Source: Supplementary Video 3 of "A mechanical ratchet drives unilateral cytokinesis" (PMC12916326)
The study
The first cells of the zebrafish embryo are very large and sit on yolk. They divide with a contractile actin band that has loose ends and never closes into a ring. The authors cut the band with a femtosecond laser, perturb the cytoskeleton and measure cytoplasm mechanics to ask how such a band can divide the cell.

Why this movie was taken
To watch actin and microtubules together at high magnification around a laser cut of the band. Line cuts were made perpendicular to the band, typically 20 µm long. Orange/yellow is actin and grey is microtubules (labels in frame); the reporters are probably utrophin–mCherry and DCX–GFP, as in the paper's other figures. After a title card, three panels are shown side by side, each with its own clock, probably three separate examples (not stated). Spinning disk confocal; the methods give single z-planes every 200–300 ms for ablation movies. The clocks run from 0.0 to 20.7 s; the moment of the cut is not stated. Scale bar 20 µm.

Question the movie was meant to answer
What, if anything, happens to the band and to the microtubules near it when the band is cut?

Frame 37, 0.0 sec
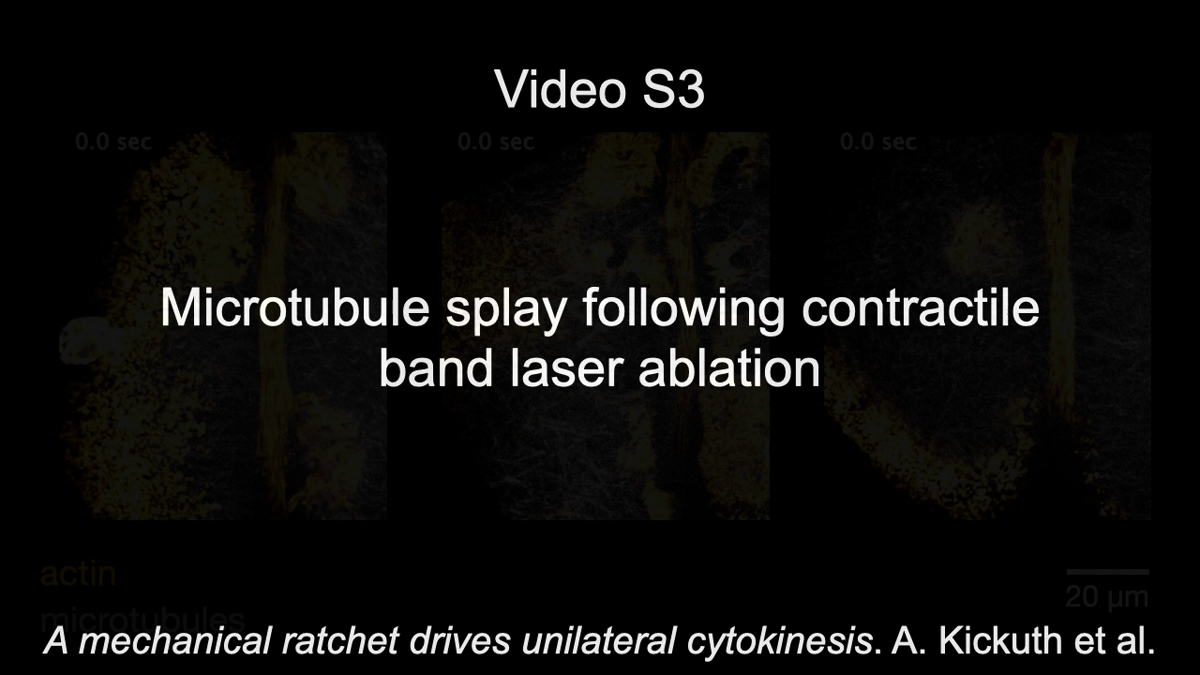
The zebrafish blastomere is dividing with an actin band that spans its cortex but, because the cell sits on yolk, has loose ends and never closes into a ring. In animal cells generally, myosin II pulls on such filaments to generate tension along the band. A closed ring can bear that tension against itself, but an open band needs something else to hold it, such as the cortex and cytoplasm along its length. Microtubule asters from the two spindle poles fill that cytoplasm; elsewhere they position the furrow, and here they might also stiffen the material around the band and anchor it. Cutting the band tests this: recoil of the cut ends would reveal tension, its extent would show how well the surroundings hold the band, and any movement of nearby microtubules would suggest mechanical coupling.

At clock zero, dimmed beneath the title card, each of the three examples already has an assembled band, with actin in fine strands running along its axis, as expected for a structure contracting lengthwise. Coarser, patchy cortical actin lies to its sides, and a faint microtubule mesh occupies the flanking cytoplasm. I see no clear cut or recoil yet, although the band fades toward one end in two examples, possibly where it leaves the focal plane. The title announces microtubule splay, but nothing here shows it yet.

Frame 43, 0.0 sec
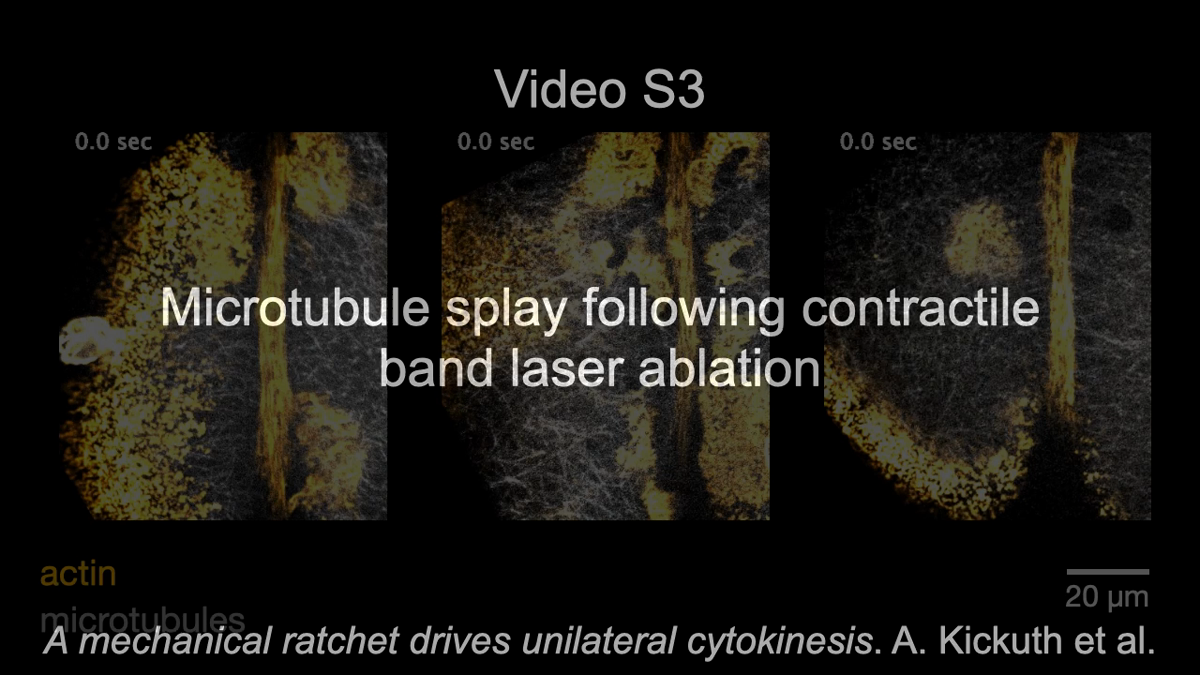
The cells have not moved on: all three clocks still read zero and the brightening is only the title card fading, so this remains the starting state of the band and its surroundings, with no recoil or microtubule splay.

The clearer view does correct one point: the microtubule mesh I called faint is in fact extensive, filling much of the cytoplasm on both sides and coming close to the band. Many of its filaments run obliquely or across the band's axis, as expected of astral arrays reaching the furrow from opposite sides. That closeness would let the mesh resist or follow band movement, but it does not show that the two are attached.

Actin strands run unbroken through most of the visible band in the first example. In the third, the band frays into a dark zone, which could be its exit from the focal plane or an early effect of the laser; this moment cannot separate them.

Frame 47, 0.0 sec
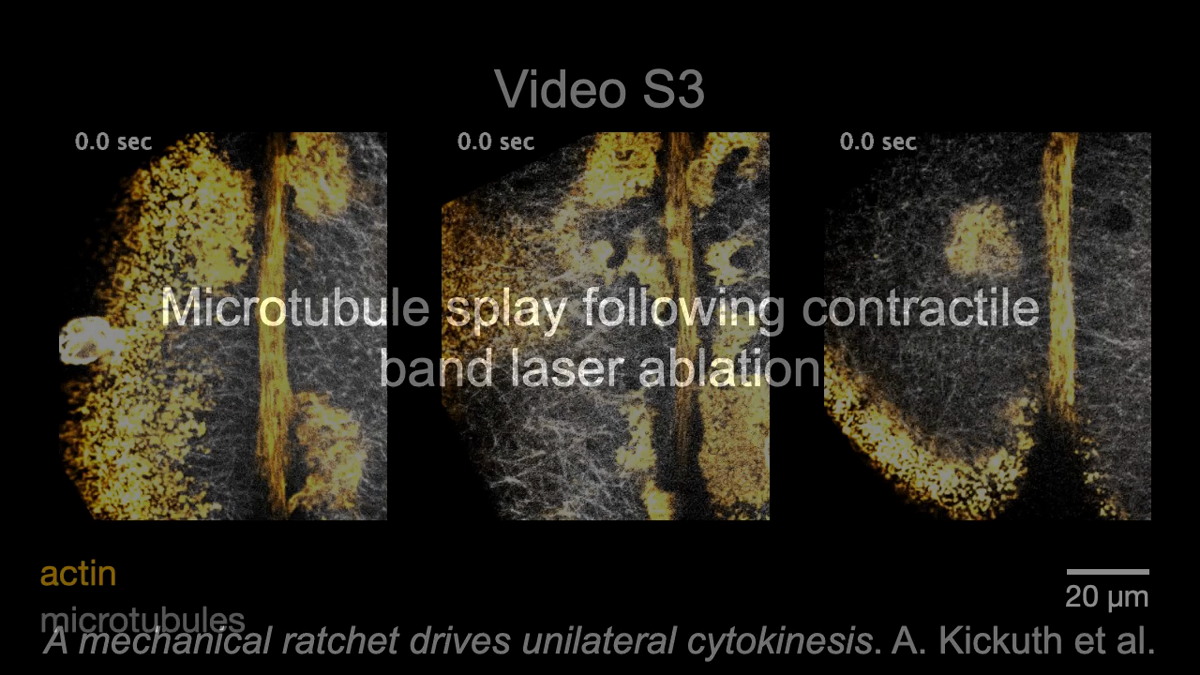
The cells still sit at clock zero. The band, cortical actin and microtubules hold the same positions in all three examples while only the title fades, so there is no recoil or splay to interpret, and this stillness says nothing about whether the band is under tension.

The clearer view does refine the baseline. In the first example the actin strands pack tightly along the middle of the band and loosen into separate strands toward one end, with no gap across them, so the band there appears uncut. The patchy actin beside the bands probably belongs to the cell cortex, caught only where a single focal plane grazes the curved surface. The microtubule-rich areas between patches would then be cytoplasm just beneath it, so missing actin there need not mean the cortex is bare.

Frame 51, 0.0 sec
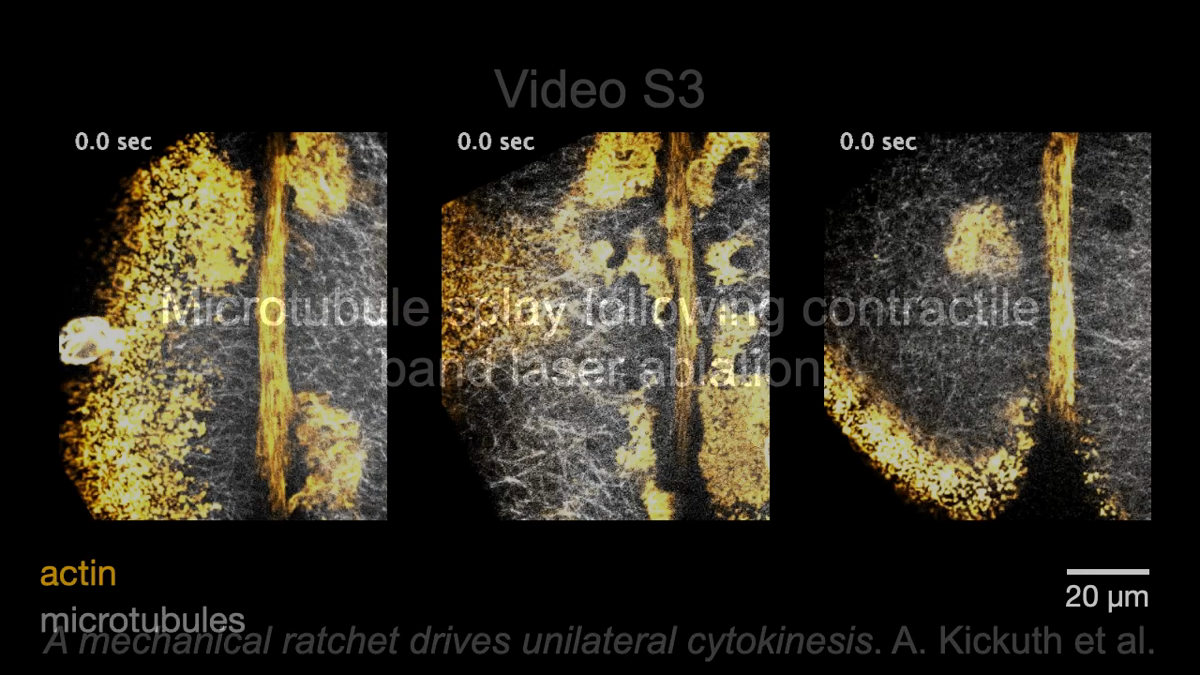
The cells are still in their starting state: the clocks read zero, and the actin strands, cortical patches and microtubules keep their places in all three examples while the title fades. There is no recoil or splay yet.

The clearer view helps with the dark zone where the third band frays. Both actin and microtubule signals are missing there, and the zone widens away from the band's end, with a similar dark gap around the fading band in the second example. A fresh cut across the band should leave a narrow gap between two actin ends, so this looks more like the cell surface curving away from the single focal plane, probably at the furrow or cell margin. I therefore lean away from the early laser effect I raised before. If so, these fading ends need not be the band's true loose ends, and they should not be read later as recoiled ones.

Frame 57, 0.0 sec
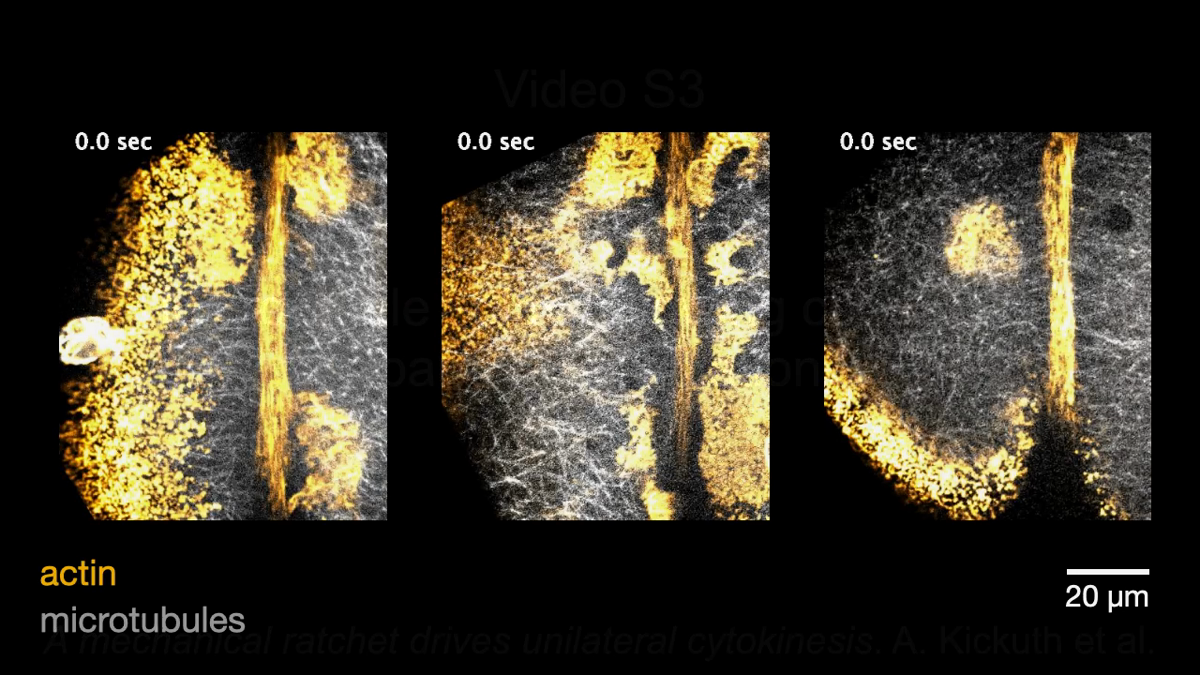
The cells remain at clock zero. The bands, cortical actin and microtubules keep their places while the last of the title fades, so there is still no recoil or splay.

With the band now unobscured, its actin strands run continuously through the middle in all three examples, so none looks severed yet. The band is roughly 5 to 8 µm wide by the scale bar. A typical 20 µm cut across it would therefore reach several micrometres into the material on either side, and microtubules come that close, especially in the first and third examples. The laser could then sever some microtubules and cortex as well as actin. Loss of filaments right along the cut would thus be weak evidence of coupling. Microtubules moving or turning beyond the cut line, in step with retracting band ends, would be a better sign that band tension is carried into the surrounding cytoplasm.

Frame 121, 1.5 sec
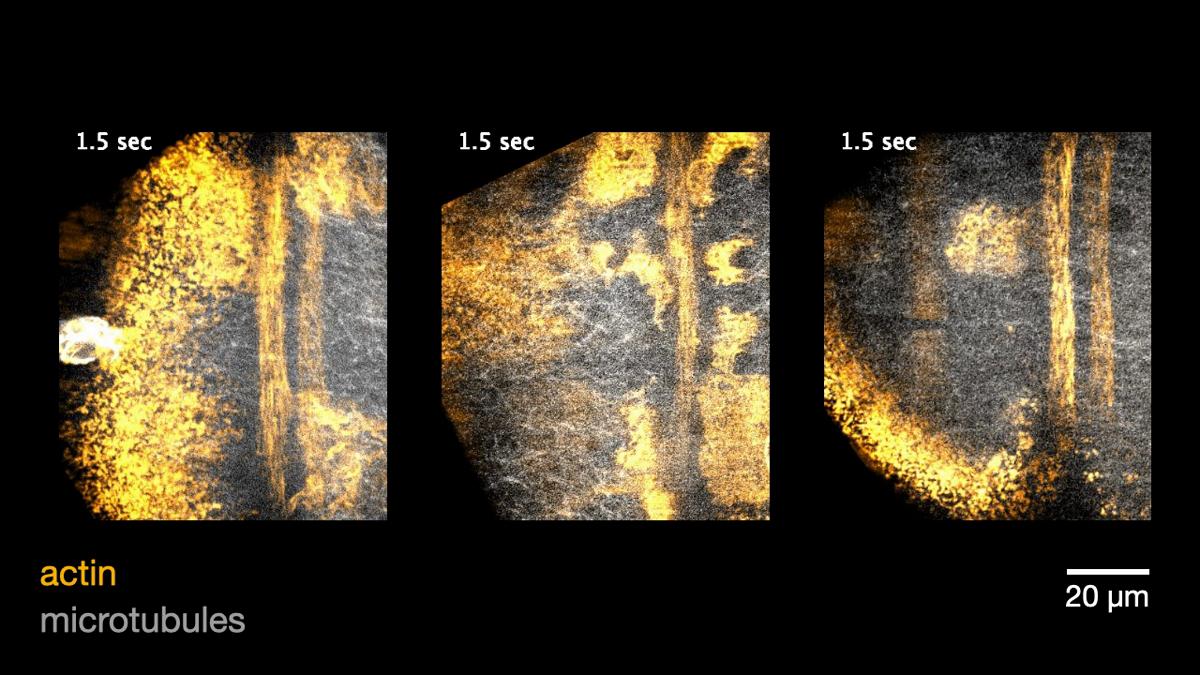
The bands stay whole and still through 0.9 s, with the actin strands and flanking microtubules unchanged in all three examples, so the dividing cells show no measurable contraction on this timescale. The dark zone at the third band's end also persists unchanged before any disturbance, further weakening the idea that it was an early laser effect.

From 1.2 s, pale copies of the band appear beside the original in the first and third examples. A cell could hardly assemble a second parallel actin band in a fraction of a second; more likely the field shifts around the moment of the cut and successive exposures are blended. The microtubules' blurring therefore cannot be read as depolymerisation or splay. By 1.5 s one faint copy of the third band carries a break of about 3 µm in which actin is almost gone, so that band has probably just been severed. The copies that still look continuous would be exposures taken before the cut. In the other two examples severing is not yet visible.

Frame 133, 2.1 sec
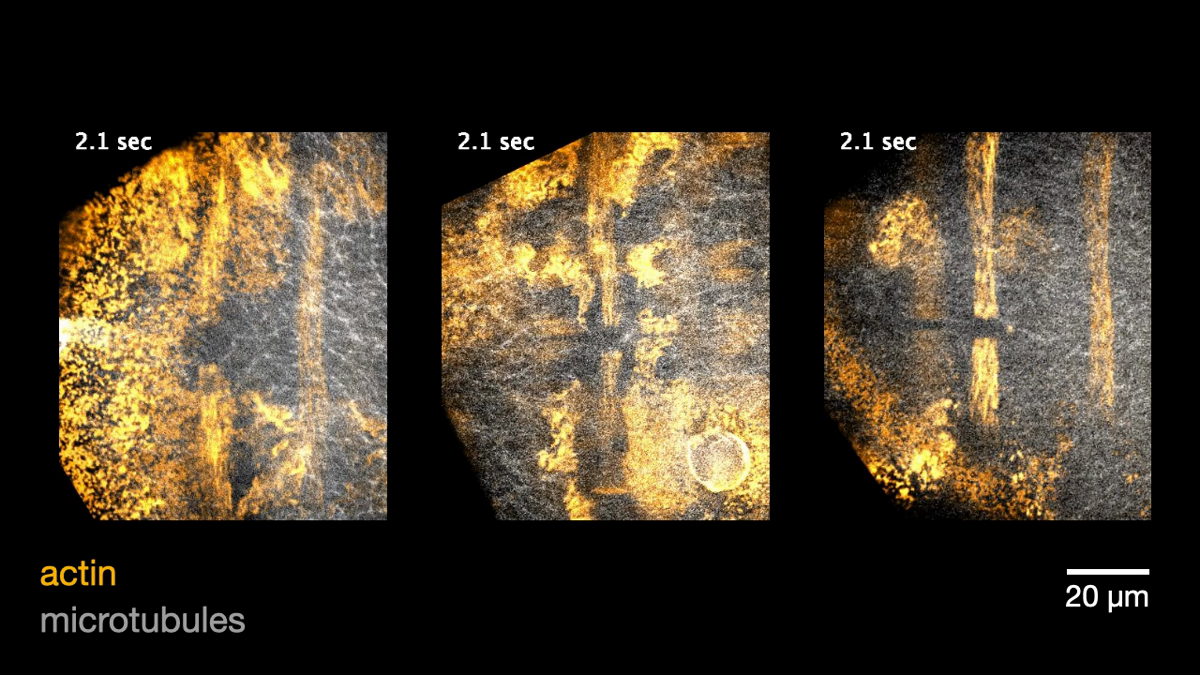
The laser has severed the actin band in all three examples, and the separation of its ends suggests that the band was under tension. At 1.8 s the third band is shown both with a narrow break of about 3 µm and, in another blended copy, with a gap of about 5 µm. By 2.1 s blunt ends face each other across 5 to 7 µm in the second and third examples, and across about 10 µm in the first, where the edges are less distinct. In the third, the gap is wider than the narrow dark slit running sideways from it, as expected if the actin ends retracted beyond the ablated line.

The cut segments remain straight and bundled, so the band keeps its internal organisation as it lets go. Straightness alone does not show side anchorage, because a tensed bundle sliding along its own axis would also stay straight. Microtubule signal is weak at the cuts, which could be direct laser damage. The intact parallel bands are image copies, and the field shift that accompanies them still prevents a reading of splay.

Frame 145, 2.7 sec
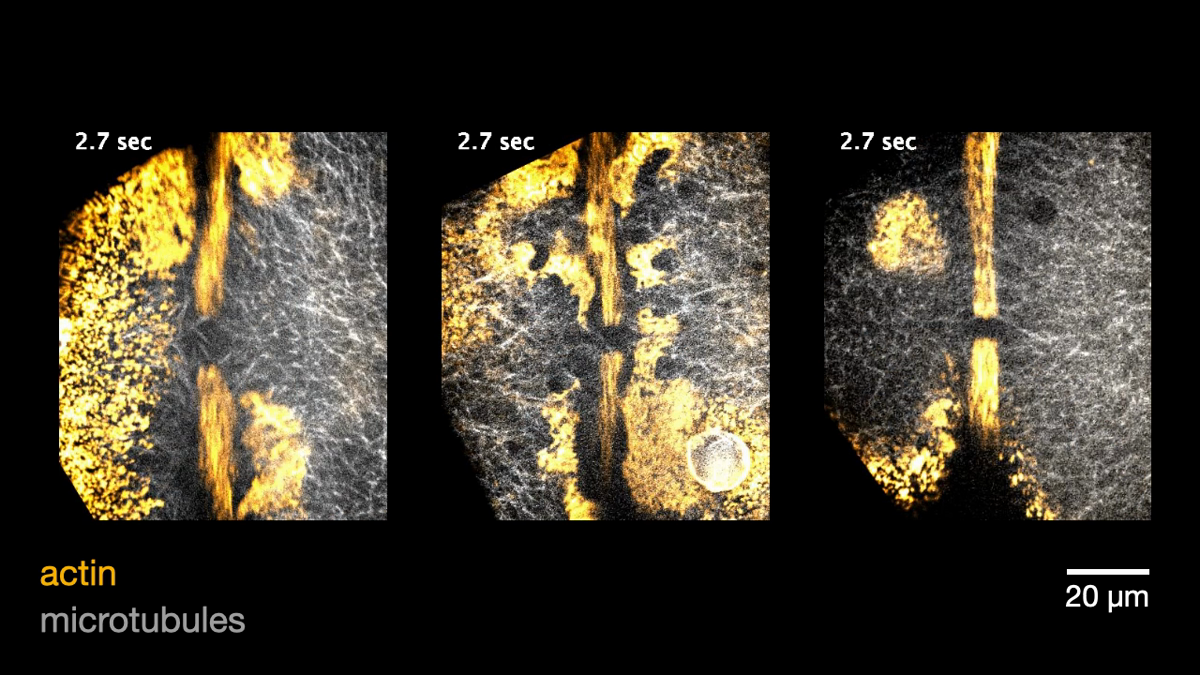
The severed bands now show clean gaps of about 12 µm in the first example, 7 µm in the second and 5 µm in the third. The gaps look nearly constant from 2.4 to 2.7 s, but each image still blends neighbouring exposures, so this brief pause is no evidence that recoil has ended. The segments stay straight and bundled up to the cut. Whether anchorage or viscous drag limits them depends on how the separation continues.

In the first example, thin straight microtubules cross the gap obliquely and others angle around its edge. This corrects my suggestion that the laser might have cleared the microtubules there: some survived or lie just beneath the cut. The mesh beside the first gap has probably begun to splay already. On one side it leaned about 15° from perpendicular to the band before the cut, and near one cut end it now leans about 23° the opposite way, toward that end. The field shift makes this comparison approximate. In the third example the neighbouring microtubules still run almost straight across the band's axis, and the gaps of the second and third remain dark.

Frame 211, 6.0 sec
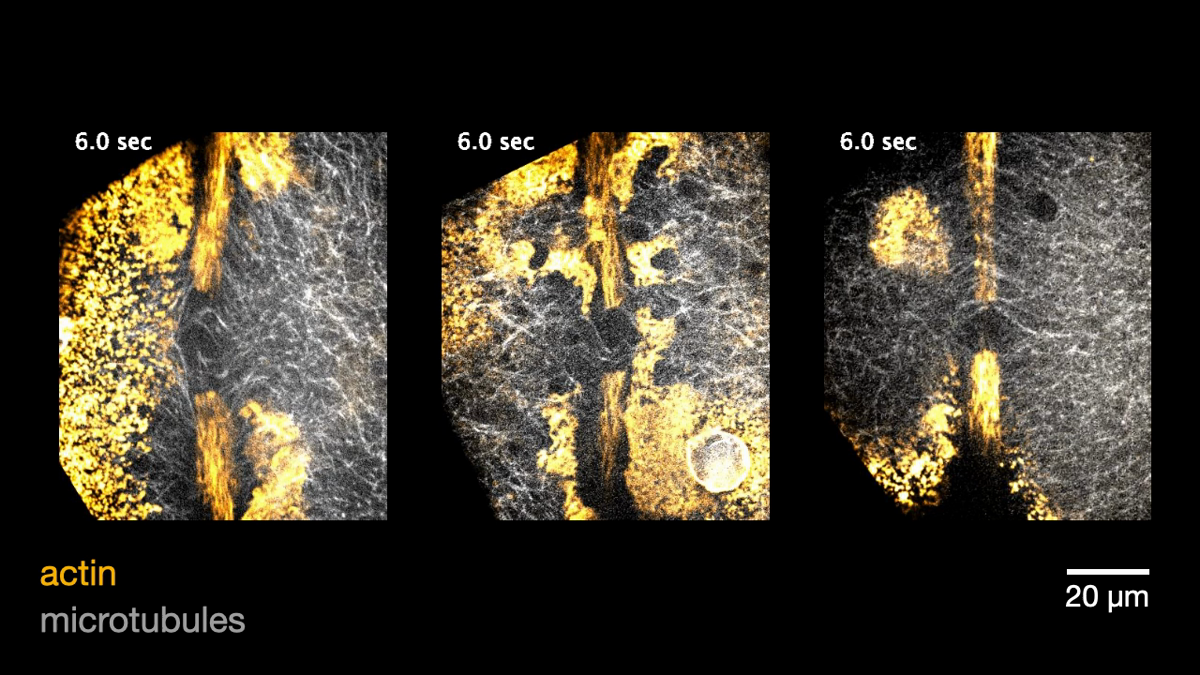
The severed bands are recoiling strongly, and the microtubules beside them now splay. The gaps have roughly doubled, to about 25 µm in the first example, 16 µm in the second and 12 µm in the third. In the first, separation slows from roughly 4 to 2.5 µm/s, as expected when viscous or elastic surroundings resist released tension. Displacement also fades away from that cut: actin beside one end has moved about 5 µm since 2.7 s, but actin some 20 µm along the same segment only about 3.5 µm. That suggests resistance spread along the band.

Around the first gap, microtubules that pointed toward the cut bow around it and fan toward the two retreating ends, and filaments that crossed the gap straight have become bent. In the third, microtubules beside the gap tilt about 15° toward each end. Splay in step with retraction supports mechanical coupling between band and microtubule-rich cytoplasm, although flow or tilting of the furrow surface could contribute. Tilting is a real possibility in the third, where the segment leading away from the dark zone has lost more than a third of its signal while the other has not, as if part of the band left the focal plane.

The cortical patch beside the first band moves about 2 µm in the same direction as the nearby end, so that cortex is probably coupled only loosely.

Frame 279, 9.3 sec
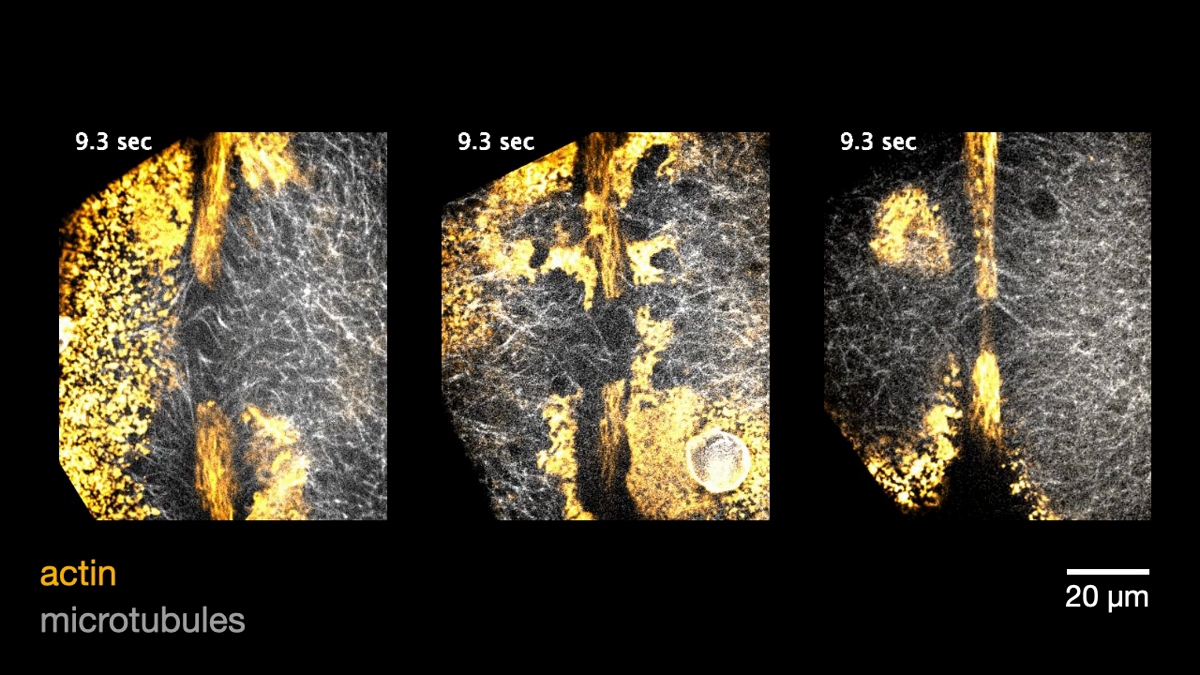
The severed bands are still relaxing but more slowly, and in the third example actin is reappearing between the cut ends. The gaps reach about 29 µm in the first example and 21 µm in the second, opening at just over 1 µm/s averaged since 6 s, roughly half the earlier rate in the first. The third has almost stopped near 13 µm. Slowing fits release of stored tension against surroundings that both drag on and hold the band; the differences may reflect tension, cut size or anchorage.

In the third gap, a thin actin strand becomes discernible from about 7.5 to 8 s and strengthens, while one blunt end tapers toward it. The gap had nearly stopped widening before the strand was more than a trace, so repair is unlikely to be what halted it. The strand could be new or recruited actin. However, the segment that had dimmed is regaining its signal at the same time, so part of the band may be returning to the focal plane and carrying surviving filaments with it.

Microtubules still bow around the first gap. In the third they now slope about 25° toward both cut ends, up from about 15° at 6 s, so the splay kept growing as the band ends settled. This supports coupling to the band, without showing direct attachment.

